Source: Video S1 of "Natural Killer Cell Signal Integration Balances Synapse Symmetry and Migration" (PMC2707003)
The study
The authors place human natural killer (NK) cells on target cells, or on glass coated with antibodies or ligands for activating, inhibitory or adhesion receptors, and film them to test how signals from these receptors affect the cells' shape, actin and movement.

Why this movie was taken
It shows the response to one activating receptor alone. Cells of the human NK line NKL, with no drug treatment mentioned, were added to glass coated with a monoclonal antibody against NKG2D. The single green channel is a membrane label; the caption says the dye DiD, whereas the main text for this experiment mentions DiO or membrane-bound YFP, so the exact label is unsure. It does not report actin specifically. The confocal plane is at the slide surface, so mainly the parts of cells at or near the glass are seen. One panel, many cells; one image every 5 s; the printed clock (h:min:s) runs from about 0:00:40 to 0:20:15. Scale bar 25 µm.

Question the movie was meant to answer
What, if anything, happens to the shape and extent of the cells at the coated surface over time?

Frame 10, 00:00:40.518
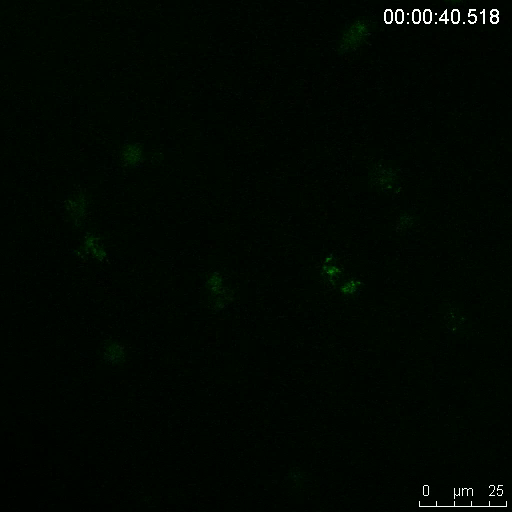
Natural killer cells decide whether to kill by touching other cells and reading the ligands they find. NKG2D, one of their activating receptors, recognises stress-induced proteins such as MICA and ULBPs; in human cells it pairs with the adaptor DAP10, which is known to recruit PI3K and Grb2-Vav1. Through Rac, that pathway can drive branched actin assembly, pushing the membrane outward and flattening the cell into a synapse. Here antibody on glass replaces the target cell, so NKL cells receive an NKG2D signal without deliberately supplied integrin ligand or inhibitory input. The test is whether this one receptor is enough to reshape them. The membrane label reports where membrane lies near the glass, not actin itself.

At about 40 seconds the cells are only beginning to meet the surface. Roughly ten show as small patches, mostly 5–8 µm across, with no broad, thin sheet around any of them. A neighbouring pair has bright, broken puncta, probably the first tight contacts made by microvilli or membrane ruffles, though labelled vesicles near the glass could look similar. Others are dim and diffuse, as expected of round cells still resting mostly above the focal plane. Arrival is therefore uneven, and spreading has not visibly started.

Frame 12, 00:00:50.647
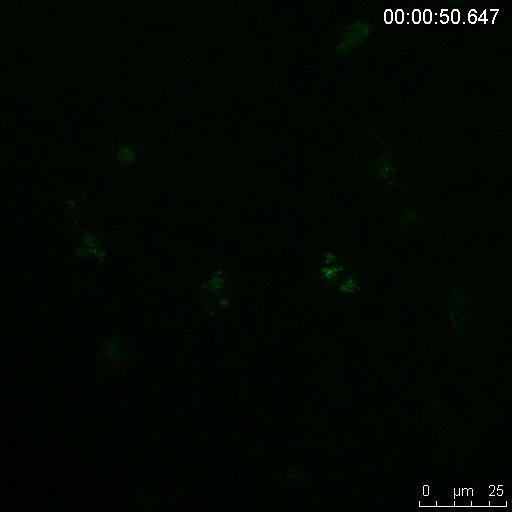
The NKL cells are still testing the surface with short-lived contacts, and none has begun to spread. In the neighbouring bright pair, the membrane puncta regroup within 5 s while each patch stays in place to within about a micrometre, so these two cells are probably already held by antibody-bound NKG2D while their ruffles or microvilli keep changing where they touch. Several dimmer cells instead shift by one to two micrometres in different directions, which argues against stage drift and fits cells rocking or settling on few, weak attachments.

Contact is being both gained and lost. A cell midway between the bright pair and the left-hand group shows new small puncta where its signal had been diffuse, whereas two cells on the far side of the pair lose the sharp puncta they had. Ten seconds is too short to tell whether NKG2D signalling has reached actin; a contact that fills in and keeps widening would be the first convincing sign.

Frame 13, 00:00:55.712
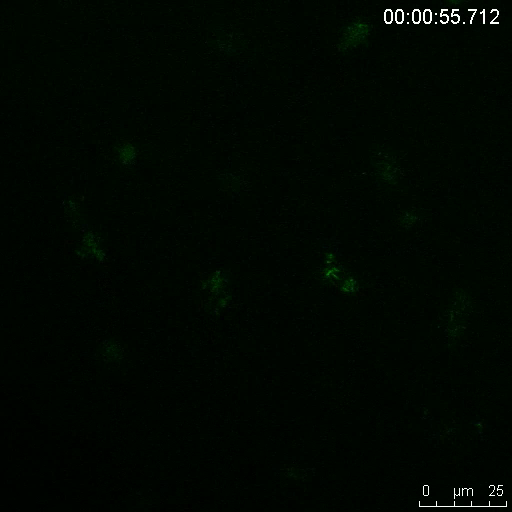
The NKL cells are still reworking small contacts rather than spreading. In the bright pair, the upper cell's clumped puncta resolve into a few short ridges about 2–4 µm long. These are probably membrane folds or ruffles pressed against the antibody, or microvilli lying along it, though the membrane label cannot show whether actin is driving them. Its footprint does not grow and may even be slightly narrower. Its partner stays about 5 µm across, with its puncta rearranged inside the same patch. Membrane is therefore being redistributed within existing contacts, with no advancing edge yet.

More cells are also reaching the surface. Two very faint, diffuse patches appear in previously empty areas, one near the top and one between the bright pair and the upper-left cell, as expected of cells sinking toward the focal plane. Sharp puncta also appear at the lower right, probably a first touch. Uneven landing means each cell needs its own time zero for judging any NKG2D response.

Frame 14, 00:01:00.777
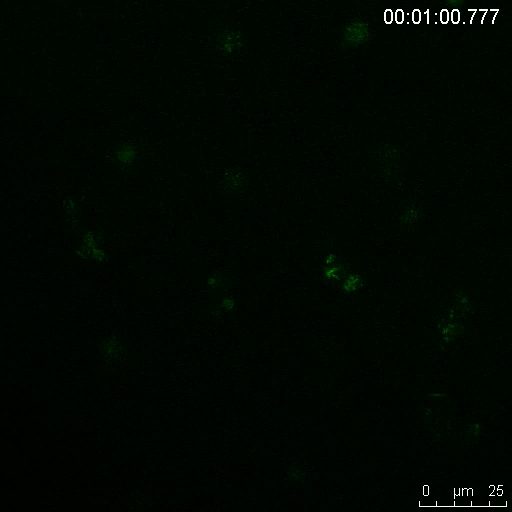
The NKL cells are starting to keep some contacts, but none has spread. In the bright pair, the upper cell's short ridges stay in almost the same place for 5 s, so these folds are probably held by antibody-bound NKG2D rather than brushing past the glass. Its partner's patch becomes more punctate and perhaps slightly wider, a change too small to call spreading.

Elsewhere, the two faint arrivals, near the top and left of centre, brighten and gain fine puncta, supporting the view that they were sinking toward the surface. The cell by the right edge also gains sharper contacts. Adhesion is not yet secure everywhere, because a cell up and to the right of the pair nearly fades from the plane. Between the pair and the left-hand group, the ragged signal resolves into two rounded patches 2–3 µm across. These could be two footholds or blebs of one cell, or two separate cells.

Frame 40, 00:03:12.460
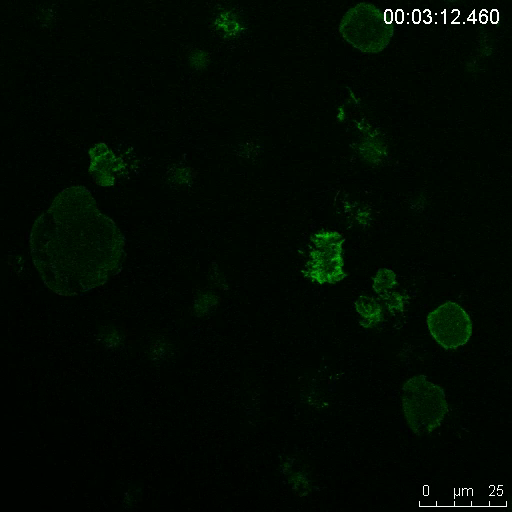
The NKL cells have begun to spread, the sign earlier frames lacked. The left-hand cell fills in its ragged contact by about 1:20, then widens from roughly 8 to 16 µm in the next 25 s. It reaches about 24 µm by 2:27 and then slows as it flattens into a thin, nearly round sheet. The small contact just above it, punctate since the start, has fused with it by now, so it was probably another foothold of the same cell.

At least three other cells follow later. The cell by the right edge holds scattered contacts for over a minute, starts filling on one side at about 2:20, and is a rounded sheet by 2:52, ending about 13 µm wide with a bright rim. This repeated order suggests a threshold: enough NKG2D engagement probably triggers actin-driven outward pushing all round, while microvilli and folds supply membrane.

The bright upper cell widens while still densely ridged, perhaps an intermediate stage. Its partner blurred into a diffuse disc and had left by 1:31, so my inference that NKG2D was holding it was premature. Many cells remain small and punctate.

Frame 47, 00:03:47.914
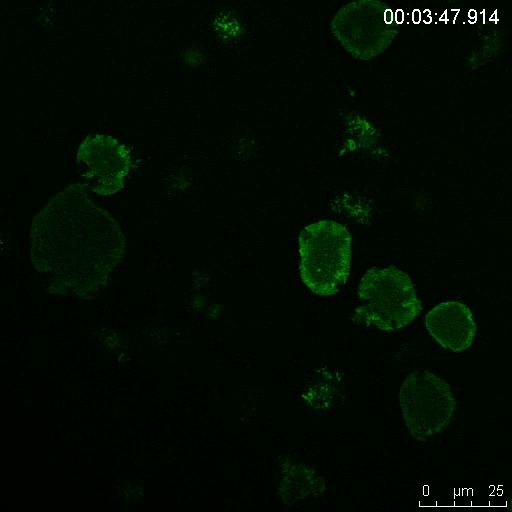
The NKL cells are turning scattered NKG2D contacts into continuous spreading fronts, now in several more cells. Just below the bright upper cell, three separate patches enlarge and join by about 3:37 into one contact roughly 18 µm across. They were therefore probably footholds of a single cell, with membrane between them zipping onto the antibody.

The bright cell confirms that its ridged state was an intermediate. Its ragged margin smooths and its interior folds fade as it grows from about 12 by 15 to 15 by 22 µm. Each end advances about 0.1 µm/s, a pace compatible with actin-driven protrusion. A broad band of brighter membrane persists at the margin. It may be ruffled or still-folded reserve feeding the edge, or a thin lamella that brings its upper and lower membranes into the same optical section.

The brighter, punctate cell above the large left-hand one also fills in and now abuts it; it is a different cell from the small contact that fused into that sheet. The large cell stays about 27 µm wide, its lower edge growing notched: spreading has nearly plateaued. Two cells above the bright one remain punctate, so the delay before spreading still differs from cell to cell.

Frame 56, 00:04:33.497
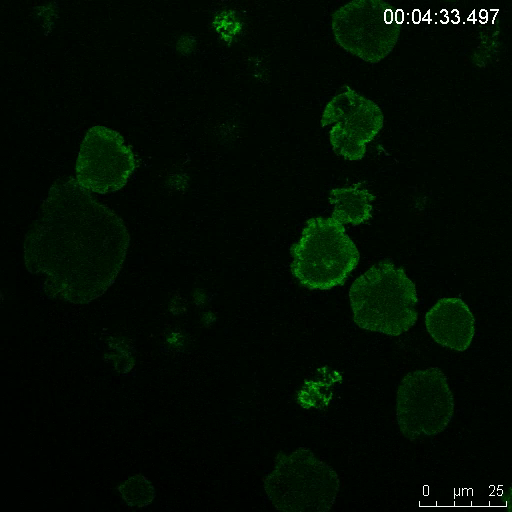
The two NKL cells that were still punctate above the bright cell have now started spreading, but at different times, which supports a threshold in each cell. The upper one fills in from about 3:58 and is a lobed sheet roughly 17 by 21 µm by 4:33. A deep cleft remains on one side, probably membrane not yet bound to antibody. The lower one stays punctate through 4:18, then becomes a continuous, spiky-edged contact by 4:28.

The bright cell changes shape more than it grows: it widens from 15 to 19 µm while shortening slightly, and a notch closes. Its smooth margin turns scalloped again, so smoothing was not a one-way step; local ruffling or brief edge retraction may explain this.

The bottom cell widens from about 13 to 21 µm, while the right-edge cell stays near 13–14 µm, so final footprints differ. I called the large left-hand cell's plateau too early, since it creeps to about 30 µm. The top and lower-centre cells remain densely ridged, still without a sheet.

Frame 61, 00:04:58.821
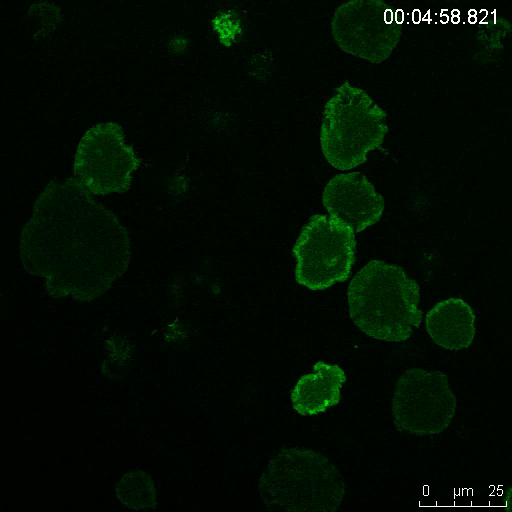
The lower-centre NKL cell crosses from ridged contact to sheet, strengthening the idea that each cell has its own threshold. Its ridges first enclose and fill the larger of two lobes, which then merges with the smaller one by about 4:53. Its overall span grows only from about 13 to 15 µm, so membrane between existing NKG2D contacts probably binds first, with outward pushing to follow.

The cell just above the bright one shows that next phase: its spiky edge smooths as it widens from about 12–13 to 17 µm, roughly 0.1 µm/s per edge, like the bright cell earlier. The uppermost spreading cell closes its cleft and lengthens to about 25 µm, supporting my reading that this membrane was simply unbound.

The bottom cell reaches about 25 µm, whereas the bright and right-edge cells barely change. The top cell's ridges become denser without enlarging its footprint, so NKG2D contact has still not triggered spreading there.

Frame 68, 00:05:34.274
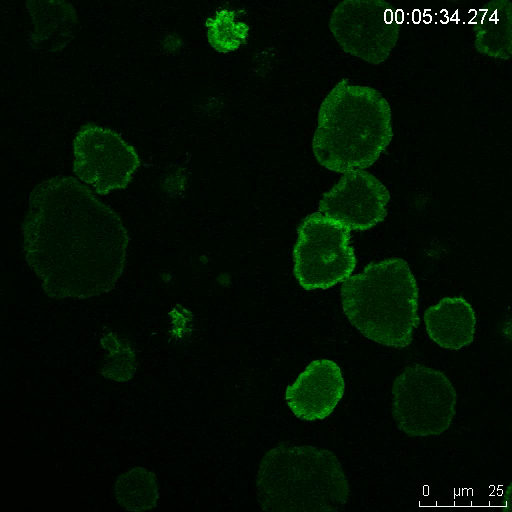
The NKL cells that have already spread now remodel their edges more than they enlarge, while late cells still cross into spreading. The top cell's dense ridges were a prelude: after about 5:19 it widens from roughly 9 to 12 µm, its centre filling in behind a ruffled margin. The cell at the upper right corner also turns from puncta into a sheet, so one activating receptor still recruits new spreaders after five minutes.

A compact membrane-rich patch a few micrometres across has appeared inside the bright cell, gathering from separate spots since about 4:20, and a fainter one is starting in the uppermost spreader. In other work on NKL cells, NKG2D gathers into a central ring where lytic granules dock (PMC3172219), so vesicles or organelles drawn to the contact are a reasonable guess, but a local membrane fold is possible.

The uppermost spreader widens from about 19 to 23 µm, with a small dark pocket opening. The cell below the bright one turns angular, so protrusion is no longer equal all round. Several rims look brighter; ruffles feeding the edge, or a centre less tightly apposed to the glass, would both explain this. The large left-hand cell stays near 30 µm, a firmer plateau.

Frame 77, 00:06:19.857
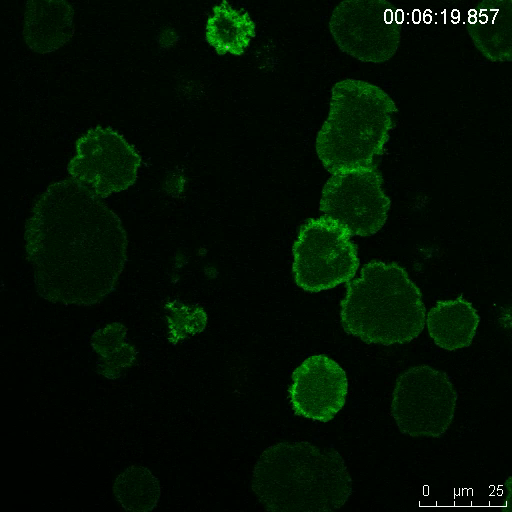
The spread NKL cells now trade territory around their edges, with local advance and withdrawal, while late cells still enlarge. The uppermost spreader loses its dark pocket by about 5:59, but its left side becomes concave and its right edge turns jagged and ruffled. Just below the bright cell, one cell loses its sharp corners and goes from angular to scalloped, and the lower-centre cell draws in its left point and rounds up. Actin-driven protrusion probably competes with local retraction, though antibody binding and release could contribute.

The small ridged cell left of the bright one widens from about 7 to 12 µm with its folds still dense, so its footprint can grow before a smooth sheet forms. The top cell reaches about 14 µm, but its centre dims inside a ruffled ring, so the filling-in I reported did not last; the centre may have lifted slightly from the glass. The bottom cell still creeps outward, from about 26 to 28 µm, whereas the large left-hand cell holds its plateau.

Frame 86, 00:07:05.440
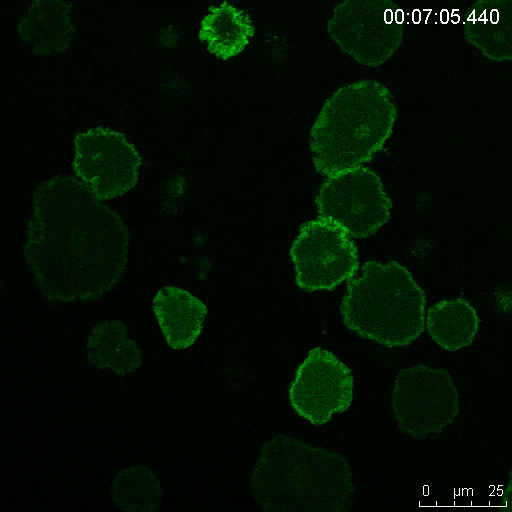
The last ridged NKL cell left of the bright one now converts its NKG2D contact into a sheet. By 6:30 its separate folds give way to a filled interior and a flap extends from its upper left. Its right edge stays ragged until about 6:50, then smooths by 7:00. The footprint grows from about 12 by 13 to 15 by 18 µm, the upper edge advancing roughly 0.1 µm/s, like earlier spreaders. Spreading therefore probably starts locally, then recruits the rest of the margin. The fainter lobed cell below the large left-hand one also joins its lobes into one contact, again suggesting membrane zipping onto antibody between footholds.

Among spread cells, the uppermost fills its concave side and becomes oval, while the lower-centre cell pushes out a point again, so its rounding was temporary. The large left-hand cell indents one flank but stays near 30 µm. The top cell keeps its ruffled ring and dim centre, so a ridged contact need not quickly become a sheet.

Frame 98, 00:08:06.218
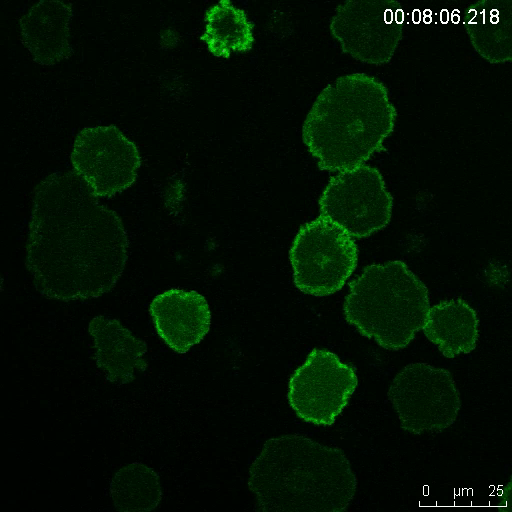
The NKL cells have mostly finished spreading and now reshape their margins, with few net gains. The last spreader, left of the bright cell, shows the change. While it was widening, its margin was already about twice as bright as its centre, as a broad band that became a flap crossed by radial folds at about 7:15. It then rounds up by 7:45, only about 2 µm wider, and the band begins to sharpen into a brighter rim while the centre stays equally bright. A spreading lamella that puts two membrane layers into the optical section, then ruffles or folds up as the edge slows, would fit; the centre need not lift off.

The lower-centre cell withdraws its point to become oval by 7:25, then pushes out a corner on its upper right, so protrusion shifts around the margin. Even the right-edge cell, long round, becomes indented and pointed. The faint cell below the large left-hand one turns ragged and deeply notched after 7:25, so its joined contact did not stay smooth; membrane may be retracting or peeling from antibody between better-held sites.

The uppermost and bottom cells still creep outward by about 1–2 µm, and the membrane patches inside the bright cell, the uppermost spreader and the cell between them persist. The top cell keeps its ruffled ring.

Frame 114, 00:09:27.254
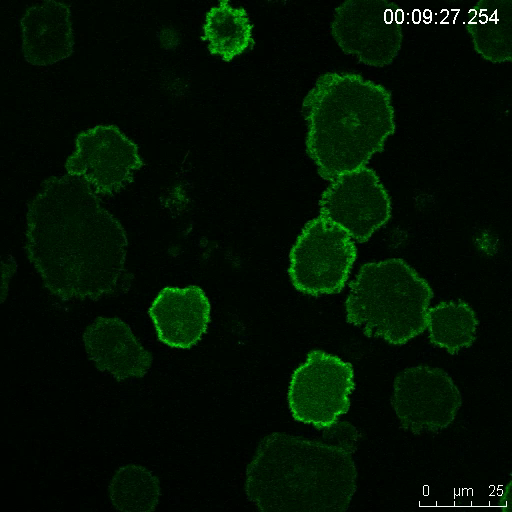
The spread NKL cells hold nearly constant overall footprints, but the first of them are now fraying. The cell just below the bright one develops notches and spikes along the flank away from the right-edge cell from about 8:35–8:45, although its overall extent stays near 25 µm. The small cell above the large left-hand one does the same from about 8:26–8:46: its even rim becomes spiky, its lower edge draws in, and a stubby lobe pushes out beside its neighbour. Spikes left by an inward-moving edge suggest retraction between sites still held by antibody.

Protrusion continues. A dim new contact appears between the lower-centre and bottom cells at about 8:50 and rounds out to several micrometres, either a late cell or an extension of the dim bottom cell. The uppermost spreader grows a ruffled flap outside its upper-left rim, probably a protrusion that buckles or lifts rather than gripping. The faint cell below the large left-hand one fills its notches by 9:27, so the detachment I suspected was local and reversible.

One punctate cell near the right edge has moved about 9 µm without spreading, continuing in one direction, so touching the coating does not by itself secure a cell. The top cell keeps its ruffled ring.

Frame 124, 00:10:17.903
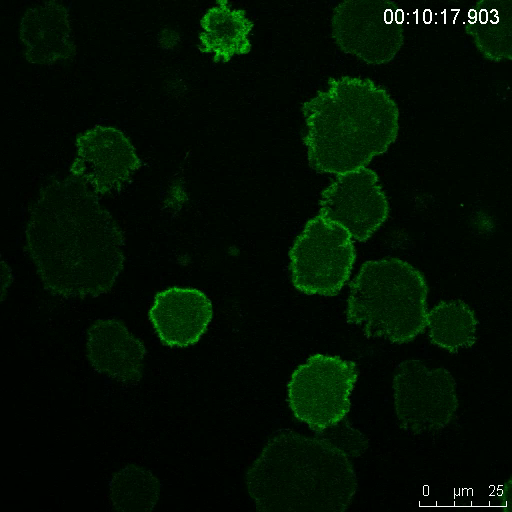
The spread NKL cells hold their overall extent while losing pieces of margin. The uppermost spreader shows both gain and loss. Its upper-left flap rounds into a lobe outside the rim, then from about 10:02 the rim behind it breaks up, leaving flap and sheet as nearly one contact behind a jagged edge by 10:17. I had guessed that this flap was failing to grip; much of it now seems to have been absorbed, probably as membrane bound the antibody.

Fraying deepens elsewhere. The cell just below the bright one opens dark clefts behind its spiky flank, and the cell above the bright one and the small cell above the large left-hand one keep spikes around similar clefts, consistent with retraction between held sites. The last spreader refills its notch by about 10:02, and the dim contact beside the lower-centre cell is still enlarging. The membrane patch inside the bright cell has faded and the uppermost spreader's is weaker, so whatever membrane gathered there has dispersed or moved away from the surface.

The travelling punctate cell moves another 5–6 µm along the same line and turns diffuse, probably losing close contact. Its steady course could be crawling or slow carriage by the medium. The top cell's ruffled ring becomes more deeply lobed without spreading.

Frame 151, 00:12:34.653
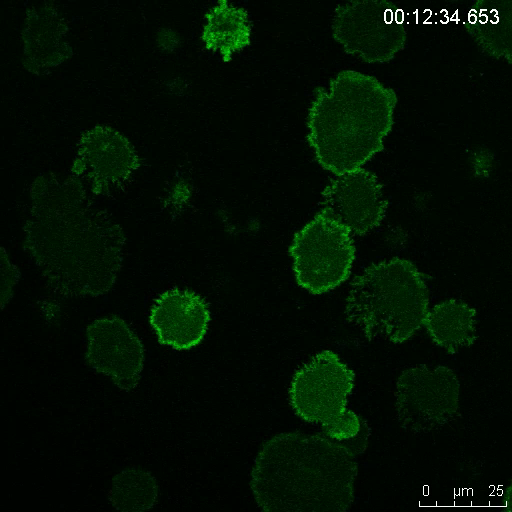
Fraying now spreads to more of the NKL cells, so withdrawal is gaining locally without a general collapse. The large left-hand cell, smooth through its plateau, breaks into spikes 2–4 µm long along its right flank from about 10:50, even as it briefly extends and withdraws a dim flap at its upper left. The last spreader's upper rim frays from about 11:49 while its lower rim stays smooth and its width barely falls. The cell just below the bright one has clefts through nearly half of its margin. The spikes probably mark antibody-held strands left as membrane retracts between them.

Protrusion continues elsewhere. The lower-centre cell pushes out a smooth, rounded lobe from about 11:03, reaching roughly 8–9 µm across and overlapping the dim contact that had grown beside it. It grows over more than a minute and persists, so a local lamella fits better than a typical brief bleb, although actin is unlabelled; part of it may lie over that neighbouring membrane rather than on antibody.

The uppermost spreader smooths and loses much of its upper-left flap, so its incorporation did not last. The top cell's dim centre refills without spreading. The travelling punctate cell regains puncta yet covers about 17 µm more in the same direction, so its contacts remain transient.

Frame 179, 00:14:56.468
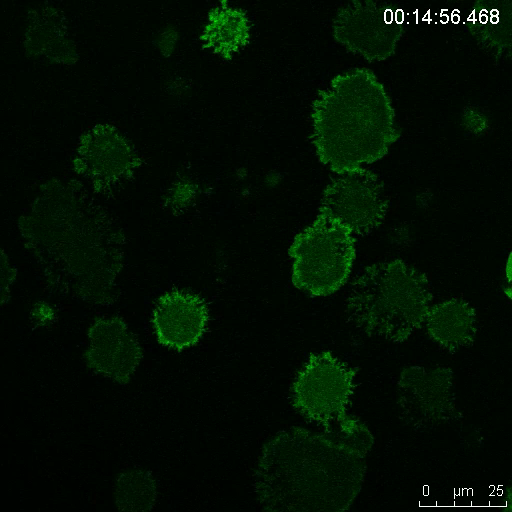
The NKL cells are losing smooth margins to spikes around more of their perimeter, yet their outer reach persists, so edge withdrawal still stops short of collapse. The cell just below the bright one shows the cost: its filled sheet shrinks by roughly a third while its outer extent changes little. It pushes out a smooth flap by 12:59, loses it by 13:20, regains one around 14:10, then ends fringed almost all round.

The lower-centre cell's smooth lobe, which I described as persisting, narrows where it joins the body by about 13:20, frays by 13:45 and shrinks to radiating remnants by 14:10, while spikes spread around the body. The remnants may still be gripping antibody, or the dim neighbouring contact they overlap. Sustained outward pushing is probably weakening, although the membrane label cannot separate weaker actin assembly from stronger contraction.

The large left-hand cell's fringe extends to its lower edge, and the last spreader's now encircles it, with only about 1 µm lost in width. Short spikes appear on the uppermost spreader's left flank by 14:36. The bright cell keeps a smooth lower edge while clefts open at its upper right. A bright cell enters from the right edge at about 14:05 and shows a smooth front by 14:56. The top cell remains ridged, and the punctate cell travels another 12 µm or so along the same line.

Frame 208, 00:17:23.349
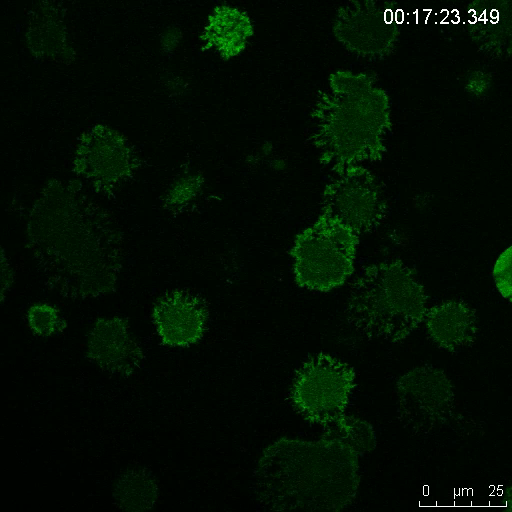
The older NKL contacts are drawing in behind their fringes, although none collapses. The uppermost spreader, already carrying short spikes on its left flank, opens deep clefts behind them from about 15:10–15:20. By 17:23 the filled edge there has moved inward by about 2 µm while the outermost tips stay within a few tenths of a micrometre. That supports membrane retracting or peeling inward between antibody-held sites. The same cell pushes a lobe from its top that reaches or nearly reaches the neighbour above by 16:58 before shortening, so protrusion and withdrawal coexist in one cell. The large left-hand cell's established fringe widens, the bottom cell frays along one side, and the bright cell's smooth lower rim becomes jagged after a brief dim flap there.

Response time still varies. A small punctate cell below the large left-hand one becomes a ring about 8 µm across after 16:30, probably a late start. The bright cell at the right edge, smooth when it came in, turns ragged and draws back by 16:32–16:50, then smooths and advances again by 17:23; it alternates rather than starting late. The small cell suggests that fresh coating can still trigger spreading, so the older cells' retreat may reflect their own signalling or mechanics. The top cell's folds pack more densely without widening.

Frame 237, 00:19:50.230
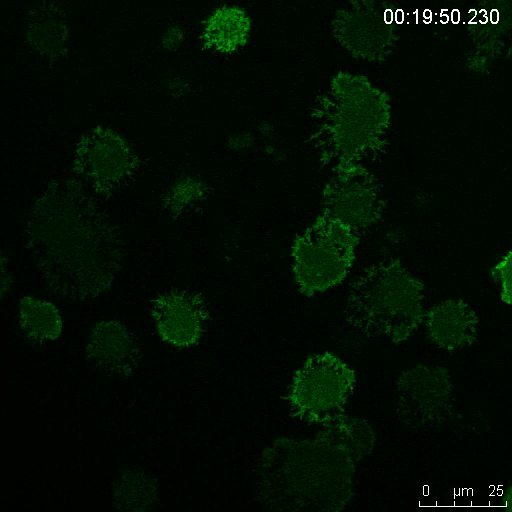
A late NKL cell now completes the shift from ring to sheet, confirming that the NKG2D antibody can still trigger spreading after 17 minutes. The small cell below the large left-hand one first buckles into an irregular, indented contact, becomes a continuous sheet by about 18:40, and rounds to roughly 12 µm, up from 8 µm, with a margin still brighter than its centre as in earlier spreaders. General loss of coating activity therefore cannot easily explain why older cells have stopped growing, although antibody beneath those cells could be used up or their NKG2D removed from the surface.

Those older cells keep nearly constant reach while their fringes persist. The uppermost spreader's left spikes stay anchored for over two minutes as its filled edge withdraws another 3 µm or so, probably because bound antibody holds membrane strands. The last spreader's sheet draws back from its upper edge, leaving longer spikes there, and the bottom cell's smooth upper rim frays. The bright cell mainly reshuffles its clefts.

The bright cell at the right edge keeps alternating between rounded and jagged margins, so its smoothing was temporary. The top cell remains ridged.

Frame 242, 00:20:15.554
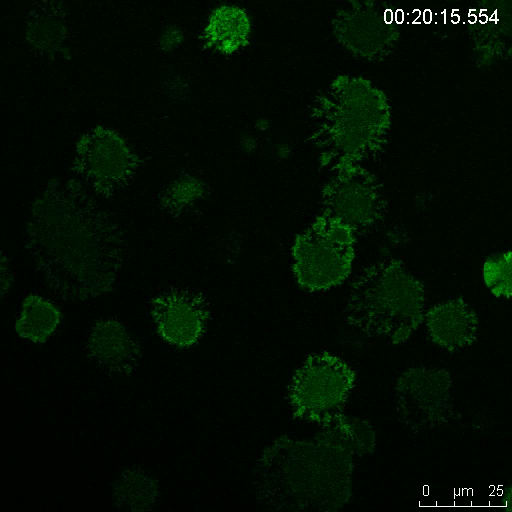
The NKL cells end the movie with protrusion confined mainly to the late arrivals, while most older contacts hold their extent behind anchored fringes. The bright cell at the right edge, which I last described as alternating between rounded and jagged, now smooths by about 20:05 into a rounded sheet crossed by radial folds. Its margin advances about 2–3 µm, roughly 0.1 µm/s like earlier spreaders, though cell movement may contribute. The late cell below the large left-hand one instead becomes angular at nearly constant width, and its already brighter rim sharpens slightly against an unchanged centre, as in the earlier change from spreading to edge remodelling.

Among older cells, the one just below the bright cell extends a small smooth lobe, so fringing has not abolished protrusion. The top cell remains ridged. NKG2D antibody alone was therefore followed by marked spreading in most cells here, with variable delays and extents; actin's role remains an inference from a membrane label.

